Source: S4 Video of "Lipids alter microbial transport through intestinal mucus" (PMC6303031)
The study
The authors ask whether food-associated lipids affect how E. coli moves in buffer and in pig intestinal mucus. They film and track single bacteria with or without "fed state" medium, a model of gut contents after a meal (maleate buffer, model bile, soybean oil, monoglyceride, fatty acid).

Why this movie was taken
It shows bacteria and lipid together, without mucus. E. coli MG1655 expressing GFP were incubated 30 min in fed state medium; the caption says they swim in maleate buffer, though the methods describe imaging this medium undiluted between two coverslips, where lipid coalesces into larger droplets (up to about 60 µm). Lipid emulsions, stained with BODIPY, are white. Bacteria and lipid were filmed one after the other, then overlaid, so they are not simultaneous. Coloured lines are computed bacterial trajectories; small coloured diamonds are presumably tracked positions. Single panel, widefield fluorescence, 20x. Stated length 20 s; the file has 252 frames, so the frame interval is uncertain. No clock or scale bar.

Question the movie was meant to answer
How do bacteria move in relation to the lipid droplets?

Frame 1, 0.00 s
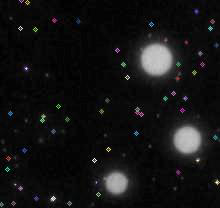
The system is a suspension of swimming E. coli sharing a post-meal fluid with oil. Each MG1655 cell fills its cytoplasm with GFP and is normally driven by a bundle of rotating flagella, powered by ion flow through membrane motors. In plain buffer such cells typically run at roughly 20 µm/s and tumble about once a second, and chemoreceptors bias when they tumble. The lipid phase is soybean oil and its digestion products, coated by bile surfactants, and small droplets merge into large ones. Lipid could affect swimming as an obstacle, as a surface that captures cells, or through dissolved bile salts and fatty acids acting on motors, membranes or chemotaxis. The tracks will test which kinds of motion occur near it.

At this moment the bacteria are dispersed as single cells, with no dense coat on the three large BODIPY-stained droplets, whose round outlines reflect interfacial tension. A few cells lie beside droplet edges, but one frame cannot separate attachment from passing by. Fainter, unmarked spots are probably cells out of focus, so the suspension has depth. No trajectories exist yet, so motility is unknown. Because lipid was filmed separately and its glare could mask cells, apparent contact needs caution.

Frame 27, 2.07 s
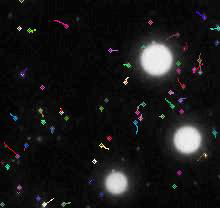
The suspension now shows two kinds of behaviour: some bacteria swim persistently while others barely move. The moving cells travel smoothly, and neighbours head in different directions, which fits flagellar propulsion better than shared fluid drift. Passive diffusion of a micrometre-sized cell would probably carry it only a couple of micrometres in this time. The two fastest cells cover just over half the largest droplet's diameter, about 17 µm/s if it is 60 µm wide, near typical plain-buffer runs; most others move at only a few µm/s. Out-of-plane swimming would shorten tracks. The nearly stationary cells may be stuck to glass, non-motile or impaired; they occur far from lipid too.

The smallest droplet gives the first encounter: a bacterium reaches its rim, slides along the curve for roughly 45° at about 11 µm/s, then begins to lift off after nearly 2 s. Its flagella probably push it along the interface without lasting adhesion. Around the largest droplet there is no common response: two cells move away, others approach, and one beside it stays put. The sudden long, straight segments that appear and vanish are probably tracking mislinks.

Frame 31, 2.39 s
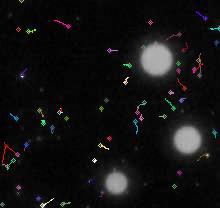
The swimming bacteria largely keep their headings, as expected of flagellar runs, and lipid still draws no shared response. Cells leaving the largest droplet continue outward, while two between it and its nearest large neighbour advance toward that neighbour; another moves away from its far side. The fastest advance about one-eleventh of the largest droplet's diameter. If that droplet is at most 60 µm wide, they swim at no more than about 17 µm/s, given the uncertain timing. Two cells beside the largest droplet barely move, but so do cells far from oil, so lipid contact need not be the cause.

The cell that slid around the smallest droplet now continues outward from its rim, so its hold there was brief. A faint spot slides along the largest droplet's rim at a swimmer-like pace, perhaps a cell skirting the interface. Elsewhere a cell fades and loses its track, probably by swimming out of focus. The droplets dim together without shrinking, so this is probably a display change, not lipid loss.

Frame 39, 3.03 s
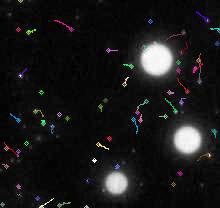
The swimming bacteria mostly sustain their runs, each carried by its flagella, still without a common response to lipid. From around the largest droplet, several continue outward. One swimmer on its far side advances about one-fifth of the droplet's diameter, or up to roughly 17 µm/s if the droplet is 60 µm wide, so the fastest cells approach plain-buffer speeds.

Two approaching cells, one nearing the largest droplet and one its neighbour, keep course without clear speeding up or attachment. A third closes on the largest droplet's opposite flank at only 5–6 µm/s. A cell far from oil bends sharply, perhaps after a tumble, so turning does not require lipid contact. The two slow cells beside the largest droplet remain there, fitting adhesion or poor motility.

The cell from the smallest droplet is now over 10 µm clear of its rim and swimming away. A faint spot stays on the largest droplet's outline without moving across the disc; the separate filming prevents calling this entry. Droplet brightness rebounds at constant size, supporting a display change.

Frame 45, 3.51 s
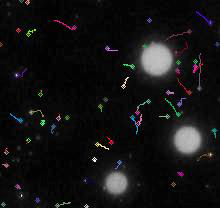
The bacteria alternate runs with changes of direction, and lipid still imposes no shared behaviour. The swimmers all seem to speed up together: two cells passing the outer side of the largest droplet each run about another fifth of its diameter, nominally about 25 µm/s at a 60 µm width. Slow and fast cells, near oil and far from it, gain by about half in the same frames, which unlinked cells would hardly do. Skipped recording frames explain this better than faster flagella, so speeds here are probably overstated.

Near lipid, responses diverge. A faint cell has curved back and is closing on the largest droplet. Another on the opposite flank keeps approaching slowly, at about 5–6 µm/s, and is still more than 15 µm from the rim, probably too far for surface capture. The swimmer nearing the middle droplet keeps its course. The cell above the smallest droplet moves clearly outward, so it was not trapped at the interface. Cells far from oil also bend sharply, so turning again needs no lipid cue. Two slow cells beside the largest droplet stay put, and the droplets dim again without shrinking.

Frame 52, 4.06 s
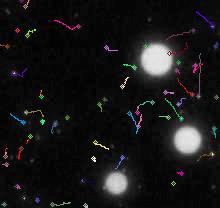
The bacteria mostly continue flagella-driven runs, and one now overlaps the largest droplet in projection. This is the faint cell that curved back. It reached the rim by mid-interval, then its tracked position moved slightly inside the outline, probably more slowly. It may be slowing at the interface, or passing above or below the curved oil edge; the separate filming prevents calling it entry or capture. All cells still seem unusually quick together, so the frame timing, not their flagella, is the likely cause.

Other encounters remain varied. The swimmer nearing the middle droplet advances without obvious deflection but has not made contact, while the slow cell on the largest droplet's opposite flank keeps closing steadily, now about 13 µm from the rim. The cell above the smallest droplet continues outward, so it is free and motile. Swimmers beyond the largest droplet keep moving, and the two slow cells beside it remain in place.

Far from oil, a cell that had bent sharply now holds its new heading, as expected of a run after a tumble. Elsewhere a marker disappears while a faint spot remains, so lost tracks need not mean lost cells.

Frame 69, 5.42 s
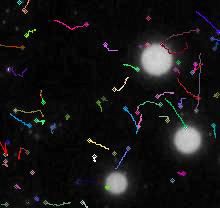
The bacteria keep swimming by flagella-driven runs, and three encounters with oil now reveal more. The cell overlapping the largest droplet has not stuck in one place: it travels along the outline from the flank toward the far pole of the disc, turning roughly with the rim. At a 60 µm droplet width its pace is up to about 16 µm/s, similar to freely swimming cells nearby. This argues against firm attachment and fits sliding along the interface. The swimmer nearing the middle droplet reaches its rim on a nearly straight course, without clear slowing or avoidance.

In contrast, a GFP-bearing bacterium that has just reached the smallest droplet's rim holds still there, pressed against it by its flagella or weakly adherent. The motile cell that left that droplet continues outward. The slow cell beside the largest droplet closes to about 9 µm. Away from oil, one swimmer turns sharply and resumes moving, probably after a tumble, so reorientation still needs no lipid contact.

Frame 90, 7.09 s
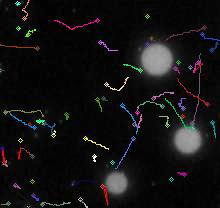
The bacteria that reach oil now show it redirecting them at its edge. The swimmer that met the middle droplet's rim head-on has turned and crept sideways along it, at about half the pace of a second cell approaching the same spot. In other work, models of bacteria at spheres and drops have contact and flow turn the cell parallel to the surface, so that it swims along it [PMC6422982]; that probably explains this turn, without a chemical cue. Crossing above or below the oil would more likely keep the original heading. The second cell meets the rim beside it by the end, so the two could now be confused.

On the largest droplet, the rim cell passes the far pole and lifts off, about 10 µm clear by the end, after roughly 2.5 s at the edge. The cell at the smallest droplet also starts to leave after about 2 s; the long straight link there is probably a tracking error. The slow cell beside the largest droplet creeps to within about 6 µm of it. Away from oil, runners and jittering, nearly stationary cells persist, so poor motility still does not require lipid contact.

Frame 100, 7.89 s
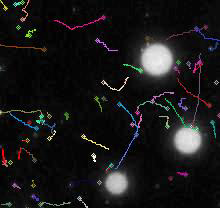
The two bacteria that met the middle droplet both stay at its edge, so swimming into oil can hold a cell there at least briefly. The first keeps creeping sideways along the curved rim at about 10 µm/s, roughly two-thirds the pace of the faster free swimmers. The second reaches the rim early on, almost stops, then starts to edge the opposite way. That fits cells pressed against the interface by their own flagella: one aligned with the surface slides, while one still facing it stalls until it turns. Weak adhesion could also explain the stall, and with the two cells this close an exchange of identity is possible.

A third encounter is slower. The cell that has crept toward the largest droplet since the start is now at its nearest, only about 6 µm from the rim, and drifts sideways along it instead of closing further.

Oil is not required for slowing, however. A swimmer between the two larger droplets had also lost its progress in open fluid, perhaps by tumbling or tilting out of plane. The cells that were at the largest droplet's pole and the smallest droplet's rim keep moving outward, and still no shared attraction or avoidance appears.

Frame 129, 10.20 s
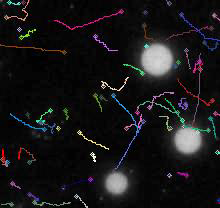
The middle droplet holds bacteria only temporarily. The first cell to reach its edge, which had been creeping along the rim, heads off roughly along the tangent and is now clearly outside the oil. Its contact lasted about 3.5 s, which argues against firm adhesion. In models, swimmers trapped at a sphere or drop escape after a variable time when random reorientation turns them away [PMC6422982]; that, or a tumble, probably released this one. The second cell slides the opposite way along the rim at about 6 µm/s. A third, fainter cell comes up beside the rim from the far side, and another swimmer approaches from open fluid.

The cell that had rounded the largest droplet's pole lingers just outside, then swims away faster, so it too left freely. A cell near the smallest droplet also moves off. The slow cell beside the largest droplet drifts sideways about 6–7 µm from its rim, neither touching nor leaving. Outcomes therefore differ in detail. Far from oil, some cells run straight while others turn sharply or loop, showing that neither behaviour depends on lipid contact.

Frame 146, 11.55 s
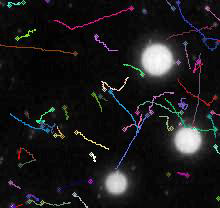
The bacterium released from the middle droplet swims steadily away without curving back, so its hold at the interface was temporary and its flagella still work. It covers about two-thirds of the distance of the quicker free swimmers, but cells far from oil are just as slow, so this need not be a lasting effect of contact.

The second cell finishes its slide along that droplet's rim and begins to lift off, about 8 µm clear by the end, after some 3.5 s in contact. Like the first, it was held without firm adhesion. Meanwhile the third, fainter cell creeps along the rim from the far side at roughly 5 µm/s, so the edge gains one swimmer as it loses another. A dimmer swimmer from open fluid inches nearer without contact.

Beside the largest droplet, one cell stays in place although its track is relabelled, and a close neighbour moves toward the rim. The slow cell that had come within about 6 µm starts to draw away. The cell that rounded the pole swims on and loses its track.

Far from oil, cells continue runs on the new headings they took after sharp turns, as expected after tumbles. Lipid still draws no shared attraction or avoidance.

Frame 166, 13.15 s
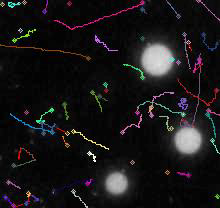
The second bacterium held by the middle droplet now swims away from it. After leaving the rim it heads almost straight outward at about 12 µm/s, reaching some 23 µm from the oil, so a few seconds of contact left it motile. Its path meets a dimmer cell coming the other way, and the drawn tracks confuse the two. The first escaped cell swims on to the edge of the view. The oil therefore held each only briefly.

At the largest droplet, one cell creeps from just outside the rim onto its edge, well below free-swimming pace, while a neighbour about 10 µm from the rim barely moves. On the other flank a cell leaves the rim and swims outward, with a faint spot left behind. The slow cell that had come close continues to draw away. Flagellar pushing against the interface or weak adhesion could explain the creeping.

At the middle droplet, the fainter third cell keeps creeping along the rim. Another cell passes the far side without turning toward the oil.

Far from lipid, two swimmers cover about two-fifths of the largest droplet's diameter, up to roughly 16 µm/s at a 60 µm width, while others barely move, so slowness still needs no oil.

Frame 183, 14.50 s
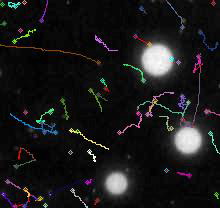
The bacterium that was the second to be held by the middle droplet now runs straight away from it at about 18 µm/s, as fast as the smoothest runner far from lipid. The drawn path shows a sharp turn here, as if a cell had reversed before touching oil, but the bacteria themselves tell otherwise: the outgoing cell, about twice as bright, came off the rim and crossed a dimmer incoming cell, and the tracker exchanged them. This is release followed by a normal flagellar run, not avoidance. The dimmer cell continues toward the droplet, and two other faint cells linger within about 8 µm of its rim. Another swimmer passes the far side without turning in.

At the largest droplet, the cell that had crept onto the rim now only jitters, and its neighbour stays put, consistent with weak adhesion or poor motility. On the opposite flank, a spot holds at the rim while the cell that left it swims outward. The straight link that joins them is probably a tracking error in detail, but the departure itself is real.

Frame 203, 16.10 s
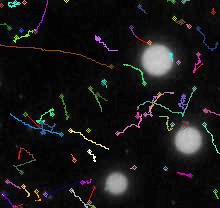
The second bacterium released from the middle droplet now holds a straight, steady run away from it, as expected of a flagellar run. It covers almost half the largest droplet's diameter, up to about 18 µm/s at a 60 µm width, faster than the smooth runner far from oil, so contact left its propulsion intact. Another swimmer passes the middle droplet's far side, bending slightly around it without closing in. At that distance, probably over 10 µm, surface capture is unlikely and chance turning would suffice.

At the largest droplet, the rim cell creeps a few micrometres along the edge while its neighbour stays put, so it is probably sliding slowly or weakly held rather than firmly fixed. On the opposite flank, the cell that left swims farther off, but the rim spot remains. Faint cells also linger just outside the middle droplet. At the smallest droplet, a new swimmer comes in from open fluid and is meeting the rim as the interval ends.

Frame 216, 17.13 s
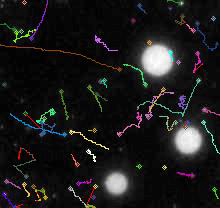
The bacteria still swim as individuals, and oil keeps a few slow cells while others run freely. The cell released from the middle droplet stays straight, covering over a quarter of the largest droplet's diameter, up to about 17 µm/s at a 60 µm width. The long-distance runner matches it, so contact with oil left no visible loss of propulsion. Another cell between the droplets moves more slowly toward the largest one, without contact.

At the smallest droplet, the bacterium that swam in stays against the rim and slides along it for about half a second, then becomes hard to see. It may have left or defocused, but the droplets brighten at constant size, so lipid signal could simply hide it.

On the largest droplet, the rim cell only shifts slightly and its neighbour stays put, consistent with weak holding. The outward swimmer on the other flank loses its track; a faint spot later appears farther out, probably the same cell. Faint cells persist at the middle droplet's edge, while the swimmer on its far side slows without touching.

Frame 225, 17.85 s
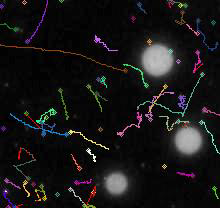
The bacteria show no new response to lipid. The swimmer released from the middle droplet still runs straight, covering about a fifth of the largest droplet's diameter, up to roughly 18 µm/s at a 60 µm width. The long-distance runner keeps nearly the same pace as it nears the largest droplet, now about half a diameter from its rim, so oil at this range neither slows nor deflects it. The other cell approaching that droplet advances at about half that pace, still without contact.

At the largest droplet's rim, the tracker loses the slow cell, then marks the same place again, and a faint bulge persists meanwhile. The cell probably never left, which supports weak holding. A spot also shows on the smallest droplet's rim, farther around the curve than before. It is probably the same bacterium sliding along the interface, lost from view for a moment rather than released.

The swimmer on the middle droplet's far side edges slowly inward, probably too far away for surface capture. A sudden straight segment along the top of that droplet is probably a mislink.

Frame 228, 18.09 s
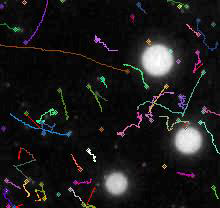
The bacteria keep doing what they did before, and over this quarter-second no cell newly reaches or turns at the oil. The swimmer released from the middle droplet holds its straight run, at up to about 17–18 µm/s for a 60 µm droplet, so its flagella still drive it at full pace. The long-distance runner and the slower cell approaching the largest droplet edge nearer, without contact.

At the middle droplet's rim, a tracked position reappears beside the earlier jittery segments. That fits a weakly held cell repeatedly lost in the lipid's glare, but the marker alone cannot show it is the same cell. The far-side swimmer creeps inward a micron or two, and the slow cells at the largest droplet stay put. The cell sliding along the smallest droplet edges a few micrometres off its rim.

In open fluid, two swimmers come within a few micrometres and one track ends while the other continues. The tracker probably confused them, as it did the close pair beside the middle droplet.

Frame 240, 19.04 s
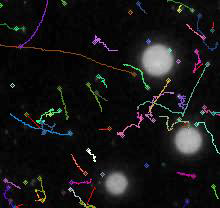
The bacteria stay independent of one another, and one swimmer now curves around oil without touching it. The cell on the middle droplet's far side has swung across toward the rim, roughly halving its gap to about 8 µm if the largest droplet is 60 µm wide. Near-wall flow attraction usually matters only within a few micrometres, so a chance turn is still the simplest reading, but the next steps could be a true encounter.

At the largest droplet, the long-distance runner closes to about a third of a diameter from the rim, and another cell approaches more slowly; both hold course. The cell released from the middle droplet runs on at up to about 18 µm/s.

At the smallest droplet, the bacterium that slid along the rim swims off along the tangent, about 10 µm clear by the end. Its contact lasted roughly 2 s, another brief hold without firm adhesion. On the largest droplet's flank, a label vanishes and returns while the spot persists, supporting a lingering cell.

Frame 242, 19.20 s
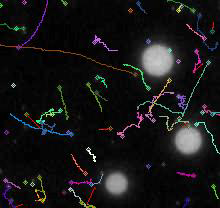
The bacteria change little in these 0.16 s, and the one apparent dash from oil is a tracking error. Beside the smallest droplet, a marked position jumps outward in two steps. At a 60 µm width for the largest droplet, that implies nearly 200 µm/s, about ten times what flagella give *E. coli*. Faint spots already lay where it lands, so the tracker joined separate cells. The bacterium it had been following keeps swimming away from the rim at a normal pace, in another direction, so that release still stands.

The swimmer on the middle droplet's far side hardly moves and remains several micrometres from the oil, so its close approach has not become contact.

Near the largest droplet, the long-distance runner and the swimmer released from the middle droplet keep their headings, each advancing a few micrometres. The slow cell that had crept to within about 6 µm of the largest droplet keeps moving away. Its bend lay along the rim at that close range, so a near-surface deflection is possible, though a tumble would also do. The slow cells at the rims stay put.

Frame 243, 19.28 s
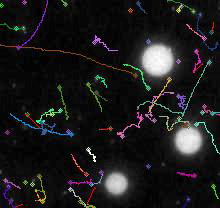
The bacteria do nothing new in these 0.08 s, about the time a fast *E. coli* needs to swim its own body length. The swimmer released from the middle droplet and the cell approaching the largest droplet each edge ahead on the same heading by about 2 µm or less (at a 60 µm width), close to the tracking error. The approaching cell is still more than 10 µm from the rim, so it is not yet a surface encounter.

Beside the smallest droplet, a marker now sits on the bacterium at the start of the doubtful jump, while the outer position stays marked too. Two separate cells therefore exist, which confirms the mislink; the first is about 15 µm from the rim and still moving outward. On the largest droplet, the rim marker vanishes as the lipid brightens, but a slight bulge remains, so the cell probably has not left.

The middle droplet's far-side swimmer stays put, with a gap of roughly 7–8 µm.

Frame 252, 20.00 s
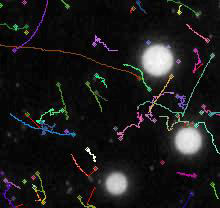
The bacteria finish the movie as they swam through it, each cell on its own course with no shared attraction to oil or avoidance of it. The swimmer released from the middle droplet is still running straight, at up to about 19 µm/s for a 60 µm droplet. The long-distance runner passes obliquely below the largest droplet without bending toward it, while a slower cell closes on that droplet to within about 8–10 µm.

Near the smallest droplet, the bacterium that left its rim moves steadily outward at about 18 µm/s, driven by its flagella. In the final step another cell's track jumps onto it while a faint spot stays behind, so that sharp turn is a mislink. Other tracks there end, yet faint spots persist.

The largest droplet's rim cell is marked again at its old position, which supports weak holding. The middle droplet's far-side swimmer closes to about 4–5 µm, beside other faint cells at that rim, but contact is not shown. Across the movie, oil redirects swimmers along its edge and holds most for only a few seconds, and none is seen crossing a droplet.

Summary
Each GFP-labelled *E. coli* is pushed by rotating flagella through a post-meal fluid containing oil droplets, and the population behaves as unlinked individuals. Smooth runs and near-stationary cells both appear from 2 s, far from oil as well as near it. If the largest droplet is 60 µm wide, the best runners sustain about 17 µm/s and a typical tracked cell only 4–5 µm/s. All cells appear about 1.5 times faster from roughly 2.8 to 5 s, which is probably irregular frame timing.

Six swimmers meet an edge, slide along or wait there, and leave: at the smallest droplet (0.2–2 s, 4.5–6.5 s and, with one brief loss from view, about 16–18 s), the largest (3.9–6.3 s) and the middle one (5–8.5 s and 7.2–10.8 s). Contacts last about 2–4 s. The second cell at the middle droplet then runs straight until 20 s; the drawn track, which shows a cell turning back untouched at 14.5 s, has exchanged it with a dimmer neighbour. A slow cell drifts to within about 6 µm of the largest droplet near 8 s and away again. Other cells creep or linger at rims, probably weakly held. One beside the largest droplet stays put all movie with a visible gap, so it is probably stuck to glass.

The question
The movie answers this partly. Cells swim among the droplets with no shared attraction or avoidance. Direct encounters redirect cells along the oil's edge and hold them briefly, and they leave still motile; cells lingering at the largest droplet (13.15–20.00 s) suggest longer, weak retention. No cell is seen crossing a droplet's disc, and passing near oil does not stop a run (17.85–20.00 s).

The evidence is limited: bacteria and lipid were filmed separately, depth is unresolved, glare hides rim cells and tracks are sometimes mislinked. Contact and adhesion are therefore not proven, and very dim cells inside a disc could be missed. Without a no-lipid comparison here, the movie cannot show whether the medium changes speed or tumbling.

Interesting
1. One cell runs smoothly for roughly 15 s or more, while others turn sharply. This could reflect cell-to-cell differences in tumble signalling (CheY phosphorylation), or bile and fatty acids lowering tumbling. The long run is fairly certain, its cause is not. Test: compare run lengths with and without each medium component, and in chemotaxis mutants.

2. Several slow cells advance steadily at a few µm/s, some in similar directions. A tiny lipid droplet, which cannot swim, drifts almost straight at about 2 µm/s, the same pace and direction as several of them, so gentle local flow probably carries part of this motion. Other slow cells head elsewhere, so confidence is moderate. Test: add passive beads and flagella-less cells, and measure motor rotation.

3. Six contacts of similar length, about 2–4 s on droplets of different sizes, suggest that release is set by random turning or tumbling at the surface. Models of swimmers at drops predict a critical drop size for trapping and a variable trapping time [PMC6422982]. Confidence is moderate, with few cases. Test: record lipid and bacteria simultaneously in three dimensions, varying droplet size and interfacial bile, with stiff beads and non-tumbling mutants as controls.

